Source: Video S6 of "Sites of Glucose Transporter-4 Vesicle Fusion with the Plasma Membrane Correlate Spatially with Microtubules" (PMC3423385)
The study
The authors use live-cell TIRF microscopy, which lights only a thin layer of the cell next to the coverslip, to examine how microtubules are arranged and behave in cultured mouse 3T3-L1 adipocytes, and how this relates to the trafficking of vesicles carrying the glucose transporter GLUT4 after insulin.

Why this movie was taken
It is one of several close-up movies of microtubule behaviour near the cell surface. One adipocyte was transfected with GFP-tubulin, serum-starved, then given 100 nM insulin; filming took place about 10 min after insulin. Single greyscale panel: bright lines are GFP-tubulin-labelled microtubules within the TIRF layer; parts of a microtubule outside that layer are not seen. Images were background-subtracted and smoothed. 1 frame per s, 90 frames; printed clock in min:sec, 00:00 to 01:29, counting from the start of the clip, not from insulin addition. Scale bar 5 µm.

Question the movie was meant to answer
Do microtubules near the attached surface of an insulin-treated adipocyte change position or shape over about 1.5 min, and if so, how?

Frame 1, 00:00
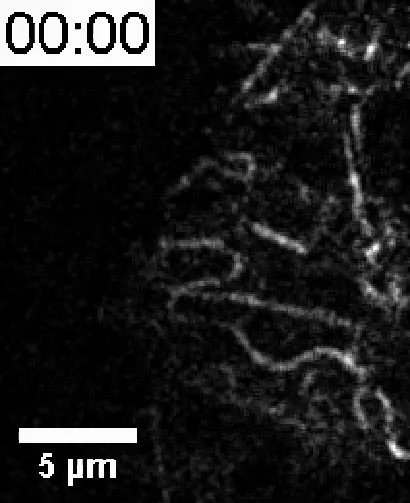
This adipocyte holds its microtubules, hollow polymers of α/β-tubulin, as a shallow network beneath the membrane attached to the coverslip. In cells generally, microtubules grow and shrink mainly at their plus ends, while kinesin and dynein carry cargo along them or, when anchored to the cortex, push and pull on the polymer itself. In fat cells insulin signals through PI3K and Akt to send GLUT4 vesicles to the plasma membrane, and microtubules probably help deliver or distribute them near the surface. The clip asks whether these tracks stay put or move and bend about 10 min into insulin.

At the start the network is sparse toward the cell's margin and denser inward. Some microtubules run nearly straight, but one bends in an S and others curl into hooks and hairpins near the edge. Microtubules are stiff, with a thermal persistence length of millimetres in purified preparations, so micrometre-scale curves imply that something is loading or holding them: motors, growth against the cortex, actin flow or crosslinks. One frame cannot separate these, nor active bending from old bends held in place. The short, isolated straight segment is probably the part of a longer microtubule that dips into the TIRF layer, so visible ends need not be true ends.

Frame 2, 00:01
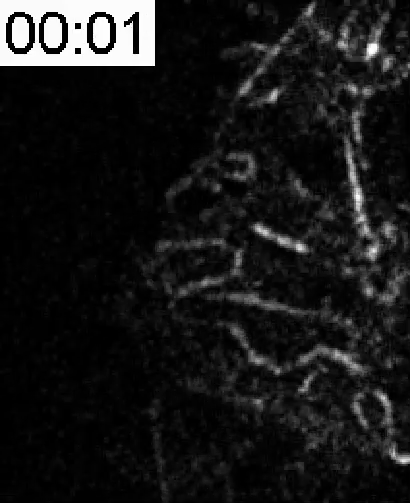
Within one second, the adipocyte's microtubules hold their overall layout, but some of the curved ones seem to change shape locally. The S-shaped microtubule keeps its course, yet its smooth bends look more angular and its trough dims, as if part of it had shifted sideways by a few tenths of a micrometre or lifted slightly out of the TIRF layer. The short straight segment and the broad marginal bend hardly move, so the whole cell has not drifted.

The hook where a microtubule turned back at the margin has largely faded, while a faint strand now shows between the upper straight microtubule and the curl below it. Microtubules typically grow at a few tenths of a micrometre per second or less, so this micrometre-scale strand more likely came into the TIRF layer than polymerised. Motors or cortical flow could be flexing the polymers, but one noisy interval cannot establish that.

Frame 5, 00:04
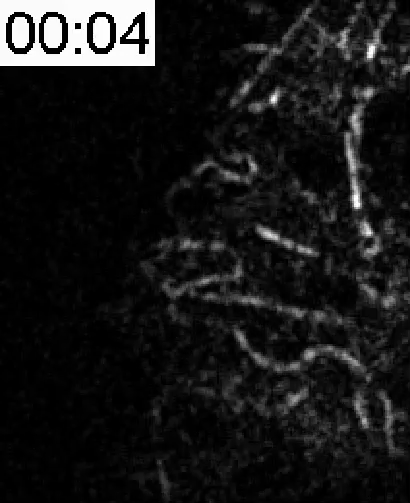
The adipocyte is reshaping one marginal microtubule while its neighbours largely hold their paths. The curl near the cell edge started as a compact hook beside a separate-looking strand. Over these three seconds its lower arm becomes continuous with that strand, then arches into a new hump, so the two are probably one polymer being buckled. The change builds over successive seconds and stays local, which fits a force along the polymer, such as motors pushing it against a held point or actin flow dragging it. New growth into view could contribute, and these frames cannot choose between them.

The S-shaped microtubule is smooth again, with its trough dimming and returning between frames, so the angular shape I described earlier was probably flicker and not bending. The short straight segment reaches slightly farther inward along its own axis, but its ends also fluctuate, so sliding, growth and a changing portion within the TIRF layer all remain possible.

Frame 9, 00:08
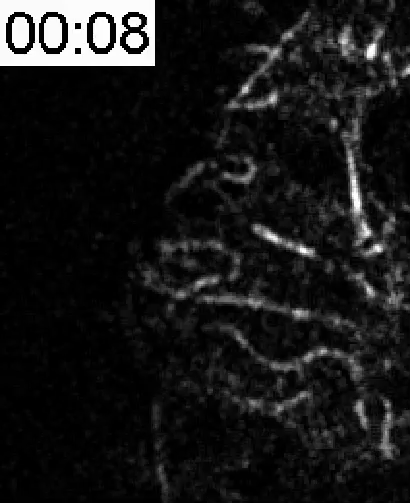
The adipocyte keeps remodelling this network piece by piece. At the margin, the hump in the curled microtubule flattens over the first two seconds into a straighter arm reaching toward the cell edge, while the hook itself stays. The load that bent it was therefore brief, or the polymer slipped past its restraint. The link between arm and hook then fades, so my claim that they form one polymer is less secure.

The S-shaped microtubule gains length at its outer end over several seconds, and that tip turns parallel to the straight microtubule above it. Its inner limb steepens, but its trough and crest barely move. Motor-driven sliding along a curved path, tip growth, or more of the end settling into the TIRF layer could each do this. The curved strand beneath it also becomes more continuous, probably by entering that layer. The short straight segment advances no further, but it keeps the roughly 0.3 µm it had gained at its inner end while its outer end stays put. That gain was thus more than a one-frame flicker; growth or more of a longer polymer settling near the membrane could explain it, but sliding would have moved both ends.

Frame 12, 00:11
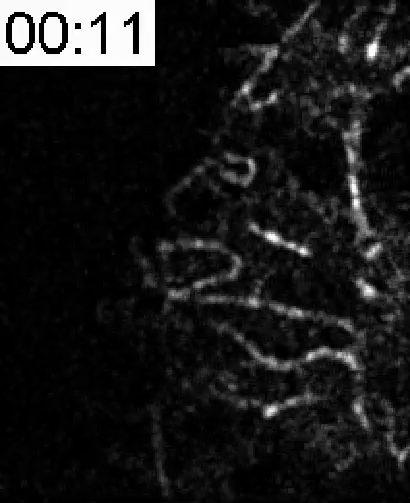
The adipocyte now mainly brings bent stretches of microtubule into and out of the TIRF layer, while most of its network stays held. Deep to the S-shaped microtubule, a sharp corner shows again within a second at the lower end of a nearly straight polymer, and then stays. It stands where a corner was already visible at 00:00 and 00:01, so an old, held bend has probably settled back toward the membrane, rather than a motor or actin flow folding the polymer now. The polymer's upper part fades, as tilting out of the layer would make it. The curved strand beneath the S flattens along its inner arm, and its low point brightens steadily over three seconds while creeping outward, probably as that stretch is pressed closer to the membrane or overlaps another polymer.

The S keeps its trough and crest, but its outer tip straightens, fades, then partly returns. The lengthening I described earlier was therefore probably the end entering the TIRF layer, rather than growth or sliding. At the margin, the arm rejoins the hook for two seconds before the link weakens again, which favours one continuous polymer.

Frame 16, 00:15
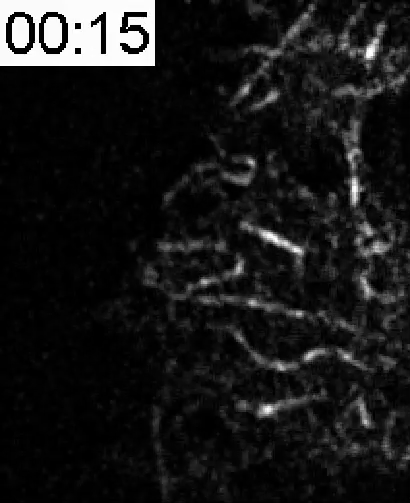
The adipocyte keeps most of its microtubules in place, but the short straight segment begins to creep toward the margin. Its outer end advances by about 0.3 µm over these four seconds and its inner end follows by about 0.2 µm, so the whole visible length may be starting to slide. At the same time its inner end brightens and gains a faint tail, turned sharply from the main axis, that lengthens over the last two seconds. The tail supports my idea that the segment is the visible part of a longer polymer; a second microtubule crossing there, tip growth, or a motor pulling that end sideways could look the same.

The S-shaped microtubule keeps its trough, but its steep inner limb swings to a shallower slope despite a brief break in signal, so the earlier steepening was reversible. The strand beneath it has straightened along its inner arm around a persistent bright point, perhaps a contact holding it near the membrane. The broad marginal hairpin loses part of its turn while both arms remain, which fits local lifting better than depolymerisation from an end.

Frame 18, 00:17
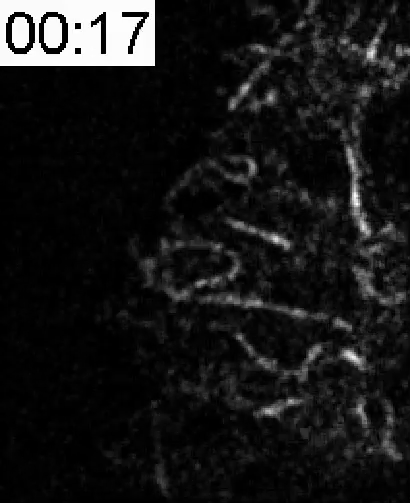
The adipocyte now shifts and bends microtubules within two seconds. The S-shaped microtubule, whose trough and crest had held until now, is flexing: its trough moves inward and the limb rising to the crest steepens over both seconds. The crest then breaks up while the inner limb stays bright, so the polymer is probably buckling under a force along its length, with the crest lifting out of the TIRF layer.

The short straight segment loses its bent tail, and both its ends shift toward the margin by similar amounts. Motor-driven sliding would do this, and could pull the tail into line, but so could a different stretch of a longer polymer settling near the membrane.

The marginal hairpin regains its rounded turn between persisting arms, which strengthens the case for local lifting over depolymerisation. The bright point on the strand beneath the S fades, so the lasting membrane contact I suggested there now looks doubtful.

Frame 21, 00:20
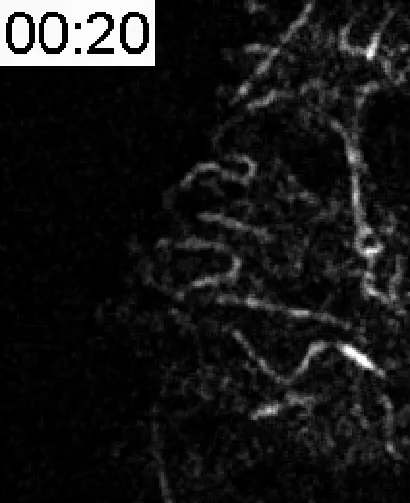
The adipocyte now appears to move one microtubule lengthwise while others nearby buckle. The short straight segment advances along its own axis toward the margin, continuing the creep that began before 00:15: between 00:17 and 00:19 both ends move outward by about 0.9 µm, at roughly 0.4–0.5 µm/s, while its visible length stays near 2.8 µm. It is still advancing at 00:20, when it dims. Equal movement of both ends strengthens the case for sliding, probably by kinesin or dynein fixed to the cortex or another filament. Treadmilling, or a changing stretch of a longer polymer entering the TIRF layer, could look similar.

The S-shaped microtubule regains its crest, joining the steep limb to an inner limb that has lengthened and brightened; the earlier gap was therefore probably local lifting, not breakage. Its trough also sharpens, so it remains flexed. At the margin, the arm arches and rejoins the hook, again favouring one polymer under repeated compression. Deeper in, the hook at the long straight microtubule's lower end closes into a small ring, more completely than in its brief near-closures since 00:08: a held loop flickering in the TIRF layer, or crossing polymers, could make it.

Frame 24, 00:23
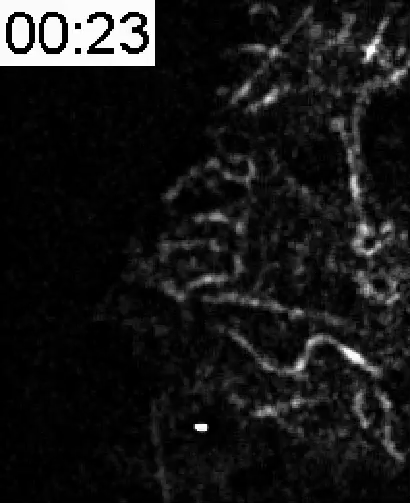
The adipocyte is bending one microtubule further while most neighbours keep their paths. In the S-shaped polymer, the limb between trough and crest steepens every second until it stands almost upright, and the crest tightens. The trough broadens from a V into a shallower, flat-bottomed bend. It breaks for one second and then rejoins, so local lifting is likelier than severing. The inner limb scarcely moves, which fits compression against a held stretch. In kidney epithelial cells, dynein bends microtubules in this way by driving them into transient pinning points (PMC4790857); no motor is visible here.

Just deep to the S's inner end, a second curved arm appears beside an existing strand within one second and persists. A pair of arms stood there in the first ten seconds too, so a preexisting polymer has probably come back into the TIRF layer.

The short straight segment stops by about 00:21, once its outer end has travelled roughly 2 µm, and leaves its original place empty. Its inner part then fades until little more than 1 µm remains, while its outer end holds. It may have met a barrier near the margin and tilted out of the layer; a changing visible stretch of a longer polymer remains possible.

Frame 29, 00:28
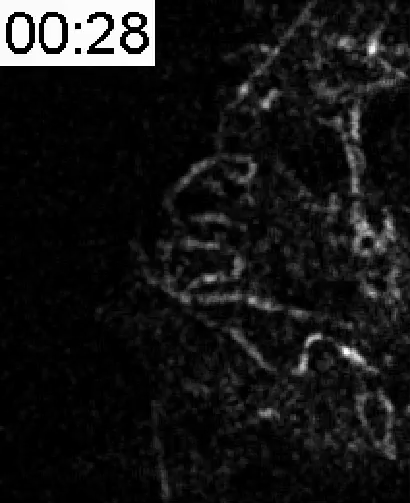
The adipocyte is smoothing its curled marginal microtubule into a wide arc. The outer arm loses its hump, and its free end turns to follow the cell edge over about four seconds, while the hook remains. A polymer pushed against the cortex, or dragged by actin flow, could bow this way; more of it settling into the TIRF layer could add length. The long straight microtubule above it also gains a faint curved extension toward the arc over the last three seconds. That could be tip growth or a hidden continuation coming near the membrane; its faintness leans me toward the latter.

The S-shaped microtubule keeps its steep limb and crest, so its buckling has slowed, while its trough sharpens, rounds and drops out, probably through small height changes. Deep to it, the paired arms repeatedly join in an arch and finally nearly close into a loop, so the second arm I called a separate polymer may instead be the other side of one sharply bent microtubule.

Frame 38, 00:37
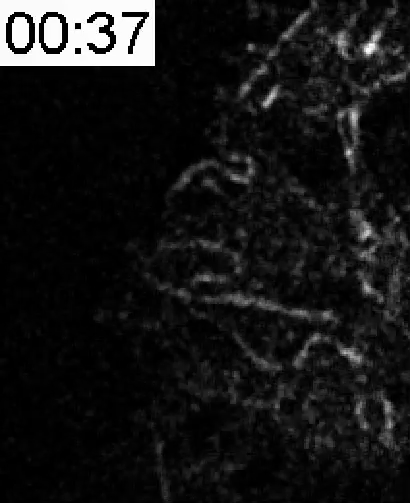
The adipocyte is relaxing the bend it had built into the S-shaped microtubule. Over about nine seconds the near-upright limb leans over into a gentler slope, and the sharp trough opens into a broad, smooth U that spreads toward the margin before dimming. The crest and inner limb stay nearly in place. This fits an elastic polymer springing back as motors let go or a pinning point releases, as bends do in kidney epithelial cells (PMC4790857); outward pulling on its other end could also open the bend. Beyond its outer end a faint strand now continues toward the place where the marginal hairpin's lower arm turns back, so the S is probably longer than it looked.

At the margin, the curled microtubule's arm drops from the hook's upper side to its lower side within about six seconds and stays there, but its outer part still follows the cell edge, so only the inner half of the arc has reversed. The short microtubule that slid toward the margin stays parked until it fades at about 00:34. The faint extension above the arc persists for several seconds without lengthening, then fades, favouring a hidden continuation over growth. The deeper ring opens and re-closes in place from frame to frame, which suits a held loop flickering in the TIRF layer better than one unwinding.

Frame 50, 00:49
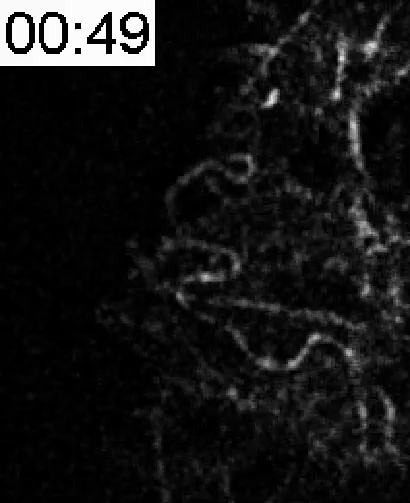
The adipocyte now appears to slide a whole stretch of microtubule along its neighbour. Near the dark gap in the inner network, two polymers begin as a closely apposed pair. One then travels lengthwise over about six seconds: its leading end advances at roughly 0.5 µm/s and its trailing end clears the pair, while the partner stays put. It has shifted by most of its visible length, then largely stops. Matched movement of both ends fits transport better than growth or shrinkage alone. Kinesin crosslinking the pair or cortex-anchored dynein could drive it, though coordinated growth and shrinkage or changing height remain possible.

The S-shaped microtubule keeps its rounded trough and relaxed limb, so it has not buckled again, but its inner end now bends sharply down toward the paired arms. Those arms lose their arch and end as separate strands, making my single-bent-polymer suggestion less secure. At the margin, the hairpin's lower arm becomes continuous with a second tight turn. A faint strand leaves that turn and reaches the S's outer end, so the hairpin and the S may be one repeatedly folded polymer. The long straight microtubule begins beside the same turn, however, and could equally be its continuation.

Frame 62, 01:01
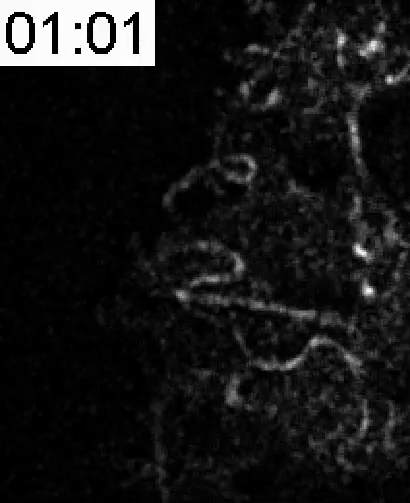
The adipocyte now mostly holds its microtubules in their bent shapes, with slower, local remodelling. At the margin, the hairpin's second tight turn appears to join the long straight microtubule, but the faint strand from that turn to the S-shaped microtubule's outer end also persists and is clearest around 00:57–00:58. Three polymers' paths meet there, so I cannot say which two are one. The S keeps its trough and crest, while its sharply turned inner end relaxes into a gentler slope.

The curled marginal microtubule nearly closes its hook into a small loop by about 00:57, as continued compression might do, though its arm may simply cross it.

Deeper in, a looped or wavy strand gives way over several seconds to two bright points. The lower one stays put, probably a membrane-near contact or overlap. The upper one begins to lengthen toward the margin, by about 0.5 µm, as a polymer sliding or settling into the TIRF layer would.

The microtubule that slid beside the dark gap does not keep its length: its trailing end recedes by more than 1 µm, mostly by 00:54, while its leading end stays near a fixed bright spot. It may be lifting or depolymerising from that end, or sliding on with its front hidden by the spot.

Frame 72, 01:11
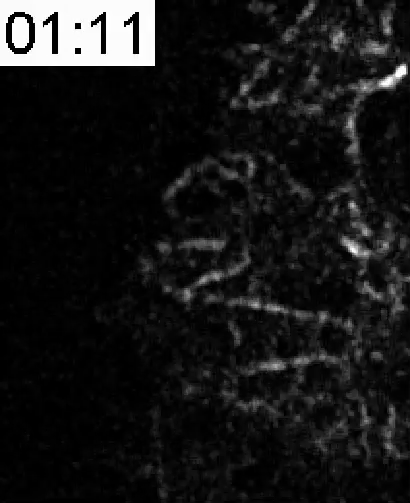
The adipocyte is turning its S-shaped microtubule into a step. Its outer limb turns nearly upright and meets the trough at a sharp corner by 01:06; the crest then flattens, so that the stretch from corner to inner end is almost straight by 01:11. The curvature has moved outward rather than vanished: following the faint strand that extends the outer limb to the hairpin's turn, the whole path stays near 8.5 µm long. A pull toward the inner end with the outer limb held, or a load shifting along the polymer, would do this. The limb fades from the corner in the last two seconds, so severing there cannot be excluded.

At the margin, the hairpin's rounded turn becomes angular and its upper arm is left as a separate straight bar. The lower arm instead meets a faint strand running toward the curled microtubule's hook, so the fold joining the hairpin's two arms now looks doubtful. The curled microtubule's arm about doubles in brightness beside the cell edge, probably pressed nearer the membrane or overlapped by another polymer.

Deeper in, the upper bright point has extended marginward into a short bar about 1.2 µm long by 01:04, then holds. The ring and a strand linking it to the lower point return within about three seconds, which favours lifting over disassembly there.

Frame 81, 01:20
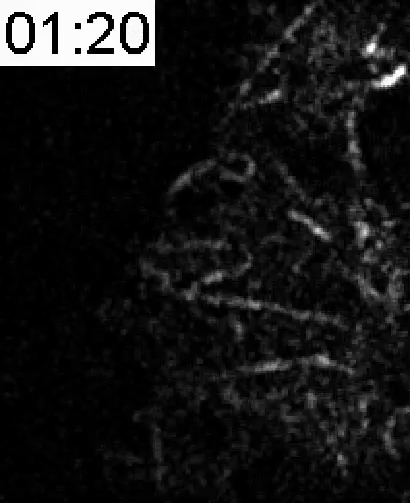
The adipocyte is moving a short, bright microtubule toward its margin, the clearest transport since the sliding near the dark gap. The polymer emerges from the short bar held at the edge of the inner network and travels along its own axis, both ends shifting the same way. It moves fastest from about 01:13 to 01:17, when its outer end covers roughly 2 µm at about 0.5 µm/s, leaving dark space behind its trailing end. It then slows and dims after shifting a little more than its own length of about 2 µm. Matched end movement favours sliding by kinesin or by dynein anchored to the cortex or a neighbour; treadmilling, or a changing stretch within the TIRF layer, remains possible.

The formerly S-shaped microtubule keeps its step. The upright outer limb rejoins the corner at 01:12 and stays in place, so the severing I left open is less likely. The straight part regains a low crest near its inner end by 01:14, loses it at 01:16 and bends again by 01:17, so it probably still carries a compressive load.

At the margin, the hairpin's upper arm rejoins a rounded turn, so its two arms may be one polymer after all. Its lower arm, the long straight microtubule and the faint strand to the S still meet at one point, which leaves open how they connect.

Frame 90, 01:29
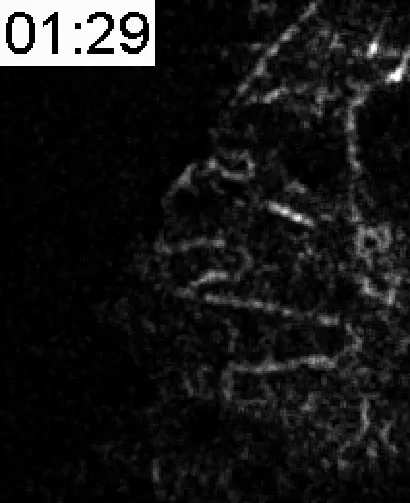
The adipocyte starts one microtubule moving again just before the clip ends. The short bright polymer beside the inner network, probably the one that slid earlier, only creeps until about 01:26, by some 0.3 µm. It then shifts toward the margin by about 0.5 µm over three seconds, keeping nearly its full length. A near-pause and restart along the same axis suits motors engaging intermittently, though a changing stretch in the TIRF layer could mimic it.

The formerly S-shaped microtubule keeps its upright outer limb and corner, and the rest stays almost straight apart from a low crest that comes and goes. By 01:29 its inner end curves up to meet the long straight microtubule, perhaps one folded polymer or two crossing ends. At the margin, the curled microtubule's bright stretch has crept about 1 µm along its arm toward the hook since about 01:06, while the link to the hook dims; the polymer may be sliding inward, or a different part may be pressed to the membrane. Beside the dark gap, a microtubule gains continuity at both ends, probably by settling toward the membrane.

Over 90 seconds, then, these tracks bend, partly straighten and probably slide within a largely retained layout. Neither insulin's contribution nor any effect on GLUT4 vesicles can be judged here.

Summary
This adipocyte keeps GFP-tubulin microtubules beneath its attached membrane as a partly restrained network: some stretches appear held, while local forces bend or shift others. Motors, actin flow and polymerisation could all supply those forces, and none was imaged. The S-shaped microtubule buckled from about 00:16 to 00:23 and relaxed by 00:37. From 01:06 to 01:11 it became a step, with an upright outer limb, a sharp corner and a nearly straight inner part that kept only a low, intermittent crest. A faint strand, clear from about 00:28, joins its outer end to the hairpin's turn, so it may be part of a longer folded polymer. At the margin, the curled microtubule's arm arched, flattened and swept into a wide arc (00:28), while its tight hook persisted. Short microtubules probably slid lengthwise at roughly 0.4–0.5 µm/s: one crept from about 00:11, ran from 00:15 to 00:21 over about 2 µm, then stayed until it faded near 00:34; one along a neighbour from about 00:38 to 00:44; and one mainly from 01:13 to 01:17, restarting after 01:26. Many ends and links came and went, probably as polymers rose out of or settled into the TIRF layer, so I saw no unambiguous growth, shrinkage or severing.

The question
Yes: near-surface microtubules in this cell change both shape and position over 1.5 min, within a largely retained layout. The movie answers whether they change clearly, but how only partly. Shape change is firmest: compare the S at 00:00, its upright inner-side limb at 00:23, its rounded trough at 00:49 and its stepped form at 01:29. Lengthwise sliding is likely from the matched end movements at 00:15–00:20, 00:38–00:44 and 01:13–01:17, although treadmilling or height changes could mimic it. With one cell, no pre-insulin sequence and no motor, actin or GLUT4 label, the movie cannot show insulin's contribution, the force source or effects on trafficking. Two other movies of the study, with no insulin mentioned, show adipocyte microtubules looping and changing shape too, one of them after low-dose nocodazole, so bending here need not be an insulin response. In kidney epithelial cells, dynein driving microtubules against transient pinning points makes similar bends (PMC4790857).

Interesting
1. The marginal hook keeps a radius of roughly half a micrometre at 00:00, 00:49 and 01:29 while its arm flexes. It may be anchored, or its lattice softened and repaired. I am confident it persists, but not why. Imaging cortical linkers such as CLASP, and fresh tubulin incorporation, would test this.

2. Short microtubules seem to move, pause and restart, as if they were themselves cargo, perhaps free of an organising centre. I am moderately sure of sliding and less sure the ends are true. Photobleached marks should travel with a sliding polymer; EB3 imaging, volumetric imaging and acute kinesin-1 or dynein inhibition would separate the alternatives.

3. A ring about 0.9 µm across flickers at one place in the inner network: partial from 00:08, most complete from 00:20 to 00:28, and closed again around 00:38, 01:04 and 01:29. A held loop or a fixed obstacle, such as a lipid droplet, could shape it, but crossing polymers could too; my confidence in the cause is low. Super-resolution with droplet and actin labels would help.

